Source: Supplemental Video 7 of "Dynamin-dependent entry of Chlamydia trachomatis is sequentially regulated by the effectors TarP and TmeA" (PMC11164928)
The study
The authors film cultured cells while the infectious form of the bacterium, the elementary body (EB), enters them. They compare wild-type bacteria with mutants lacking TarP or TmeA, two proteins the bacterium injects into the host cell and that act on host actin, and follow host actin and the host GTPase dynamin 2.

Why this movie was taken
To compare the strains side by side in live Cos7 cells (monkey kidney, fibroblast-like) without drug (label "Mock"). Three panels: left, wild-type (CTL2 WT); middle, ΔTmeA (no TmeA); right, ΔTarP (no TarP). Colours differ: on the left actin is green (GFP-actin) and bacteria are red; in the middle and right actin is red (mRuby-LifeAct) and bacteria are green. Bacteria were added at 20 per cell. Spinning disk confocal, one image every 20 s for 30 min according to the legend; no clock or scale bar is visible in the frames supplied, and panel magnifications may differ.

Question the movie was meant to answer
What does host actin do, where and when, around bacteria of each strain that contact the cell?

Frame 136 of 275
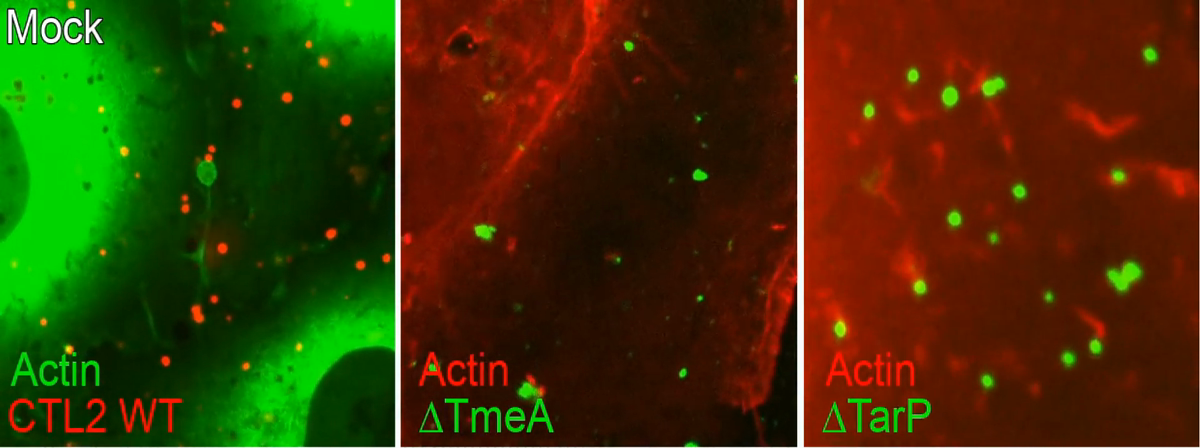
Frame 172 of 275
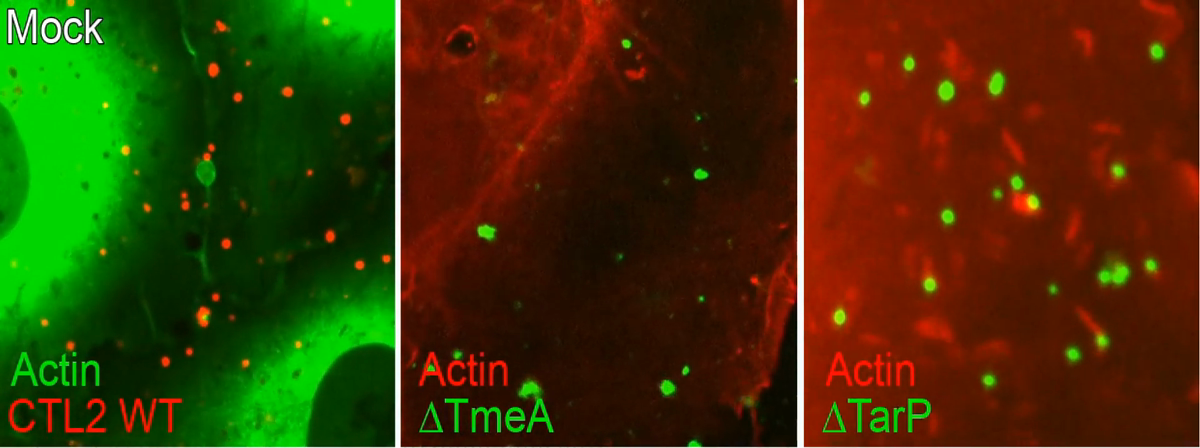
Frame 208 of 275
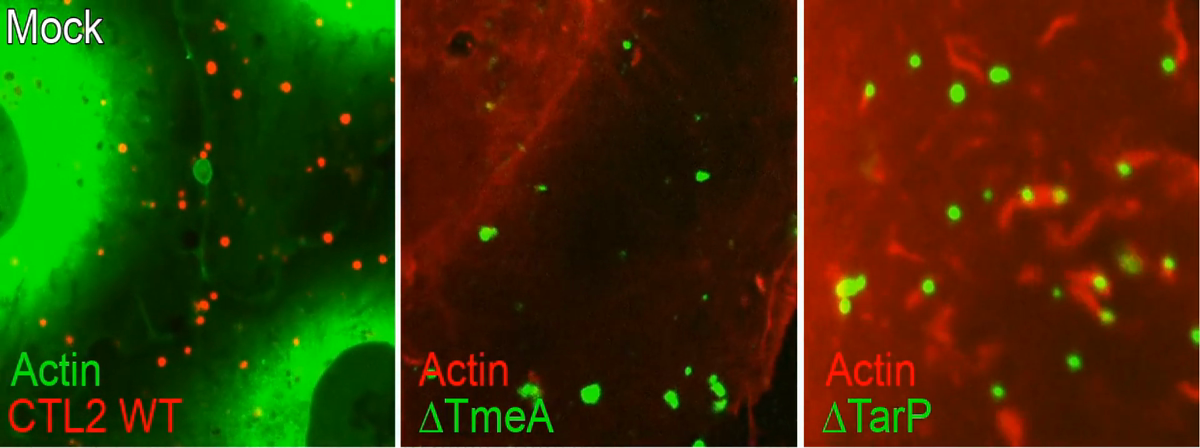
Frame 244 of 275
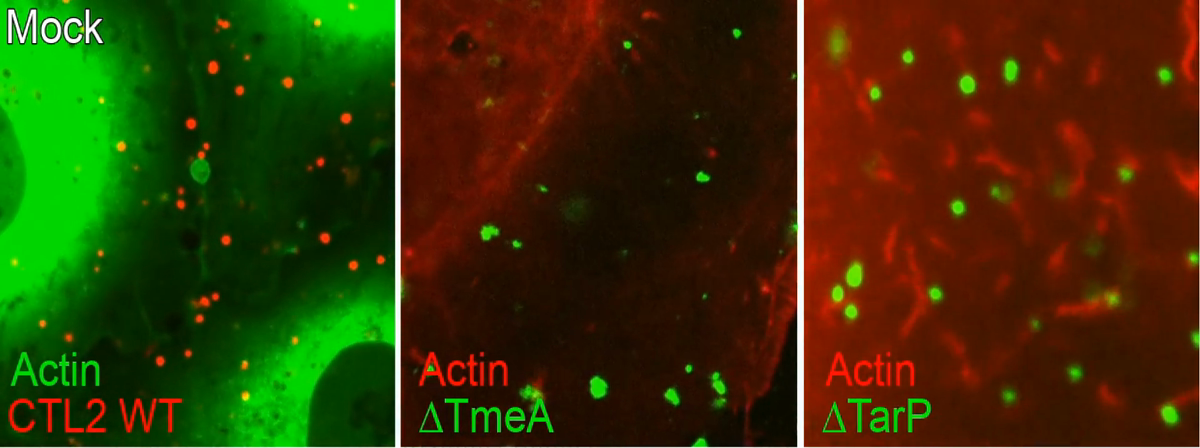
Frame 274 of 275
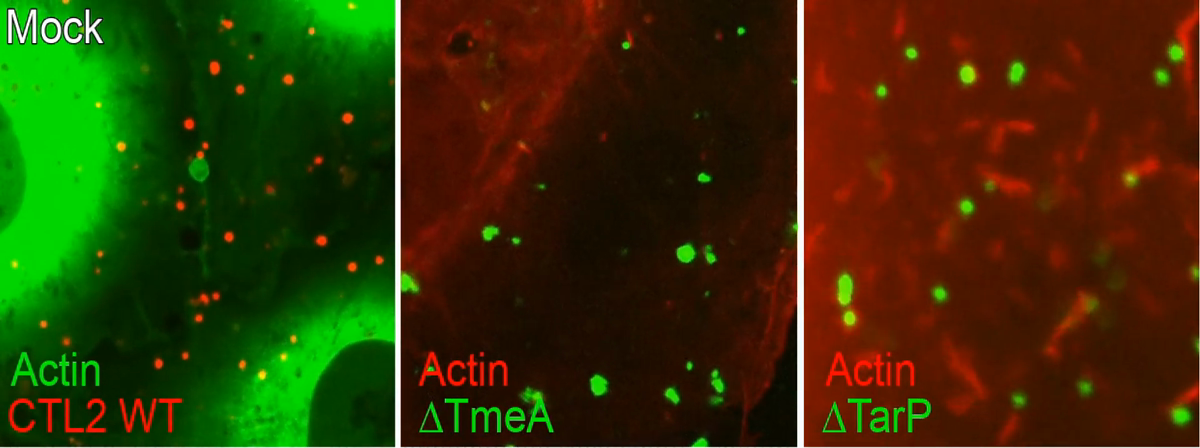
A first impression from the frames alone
Curved actin streaks multiply across the ΔTarP host cell, not only at bacteria. Seen: streaks are few and short early. They become longer, curved and more numerous from about frame 172, are dense around 208-219, and many have no EB beside them. Inference: attached bacteria might raise Rac activity or ruffling across the cell, or host factors released from local sites may build ruffles elsewhere. Light stress, a focus shift onto the dorsal or ventral surface, or spontaneous adhesion remodelling could look the same.

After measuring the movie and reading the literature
Actin ruffles spread across one ΔTarP-infected cell
In one filmed cell exposed to Chlamydia lacking TarP, short-lived curved actin streaks roughly tripled in area over 30 minutes, both beside bacteria and where no bacterium was seen to settle, but some were there from the first frame and no uninfected cell was filmed to show that bacteria caused the rise.

What is missing comes first. Whether bacteria cause this rise can only be settled by an uninfected or secretion-blocked cell filmed in the same way, and none exists in the material. Everything below concerns one cell region in one movie.

Host cells swallow Chlamydia with the help of actin; bacteria lacking TarP are taken up among broad, curved ruffles in place of tight actin spots. The first reader noticed such streaks multiplying over the ΔTarP cell, also where no bacterium sits, and wondered whether bacteria stir up the whole cell.

The observation holds. After collapsing repeated frames, streak number about doubled and area rose from about 3% to 8% of the surface. The rise is uneven: an early bump, a dip near frame 80, a climb to frame 209, then a plateau. It survives absolute and relative thresholds, so fading background did not create it. Bacteria kept their size and brightness, which argues against gross defocus. Surface that never came within 20 pixels of a detected bacterium went from 2.2% to 6.8%, and in the interior alone from 1.6% to 10%.

Bacteria do matter locally. Around 25 arrivals, streak density rose more than at random places (p=0.0095). But only 13 of the 25 exceeded the cell-wide change, and bacteria also landed where streaks were already denser.

The cell-wide cause stays open. Streaks are present in frame 1. Bacteria accumulate in parallel, yet once trends are removed, total streak area does not follow arrivals. New streaks were closer to bacteria than random pixels in the middle third, but not in the first or last. The neighbouring panel is not a fair control, and the other movies opened are cropped, later, or use other strains.

The paper covers much of this. It reports 'large blooms and mini-ruffles' for ΔTarP, citing this movie, and calls them diffuse ruffles that engulf bacteria. In Supplementary Fig. 2E long ruffles are already there in the first image, with few or no bacteria seen. Its actin curves (Figs 6, S5) cover only wild type and ΔTmeA. A later review says TarP restricts actin in space. What I did not find is a count over time or away from bacteria.

My reading: an already ruffling cell whose activity rises during filming for unknown reasons, with extra ruffles at some bacteria (about 60%). Bacteria-driven, cell-wide stimulation remains possible at 12-15%. That the streaks are ruffles and not adhesions is inferred.

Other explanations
1. Cell-wide stimulation by attached EBs (Rac/PI3K, receptor signalling, or TmeA without TarP's focusing): about 15%. For: EB count and streaks both rise; far streaks rise too. Against: pre-existing streaks, no arrival-locked cell-wide rise, no control.
2. Ruffles start at EBs and spread, or follow EBs outside the crop or focal plane: about 15%. For: arrival-linked local rise, p=0.0095; mid-movie births EB-biased; ruffles at EBs lengthen, frames 170-236. Against: 12 of 25 arrivals do not exceed the cell-wide change; last-third births not measurably EB-biased.
3. Fresh medium, temperature or light stress: included in the best explanation, not separable.
4. Focus drift onto the dorsal or ventral surface: about 7%. Against: stable EB size and peak.
5. Bleaching or contrast scaling: about 3%. Against: absolute thresholds also rise.
The middle (ΔTmeA) panel's central zone stayed nearly flat (0.0195 to 0.0223), but differs in cell, magnification, EB load and brightness, so it is no matched control; the measure was not validated there, and a few streaks are visible near its upper edge in the supplied frames.

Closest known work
Nearest, opened: PMC11164928 (source). Same: ruffles and blooms with ΔTarP EBs, in this very movie. Left as new: only the measurement in one cell that streak area rises about 2.7-fold over 30 min and also where no EB was detected.
PMC12203932 (2025 review, passages opened): TarP spatially restricts actin; without it TmeA actin resembles mini-ruffles and blooms, citing Romero & Carabeo, J Cell Sci 2022. That 2022 paper was not found by search and not read; it may show more.
PMC5955597 (Ford 2018, passages opened): macropinocytosis-like entry with ruffles near EBs; no rise away from EBs in those passages.
PMC4868309 (Shigella, passages opened): macropinosomes surround the invasion site.
PMC8042924 (abstract only): Rac activation without bacteria makes dorsal ruffles.

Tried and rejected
Bleaching/threshold effect (seven thresholds, a check: rise survives). Gross defocus. Edge ruffling only (interior mask rises). Streaks only at EBs (never-EB zones rise). EB enrichment as pure shared location preference (local rise after arrival p=0.0095; but pre-arrival density was also high, p=0.049, so preference contributes). Arrival-locked cell-wide increase (no clear lag). Middle panel as matched control (rejected). A check returned no output; replaced by checks.

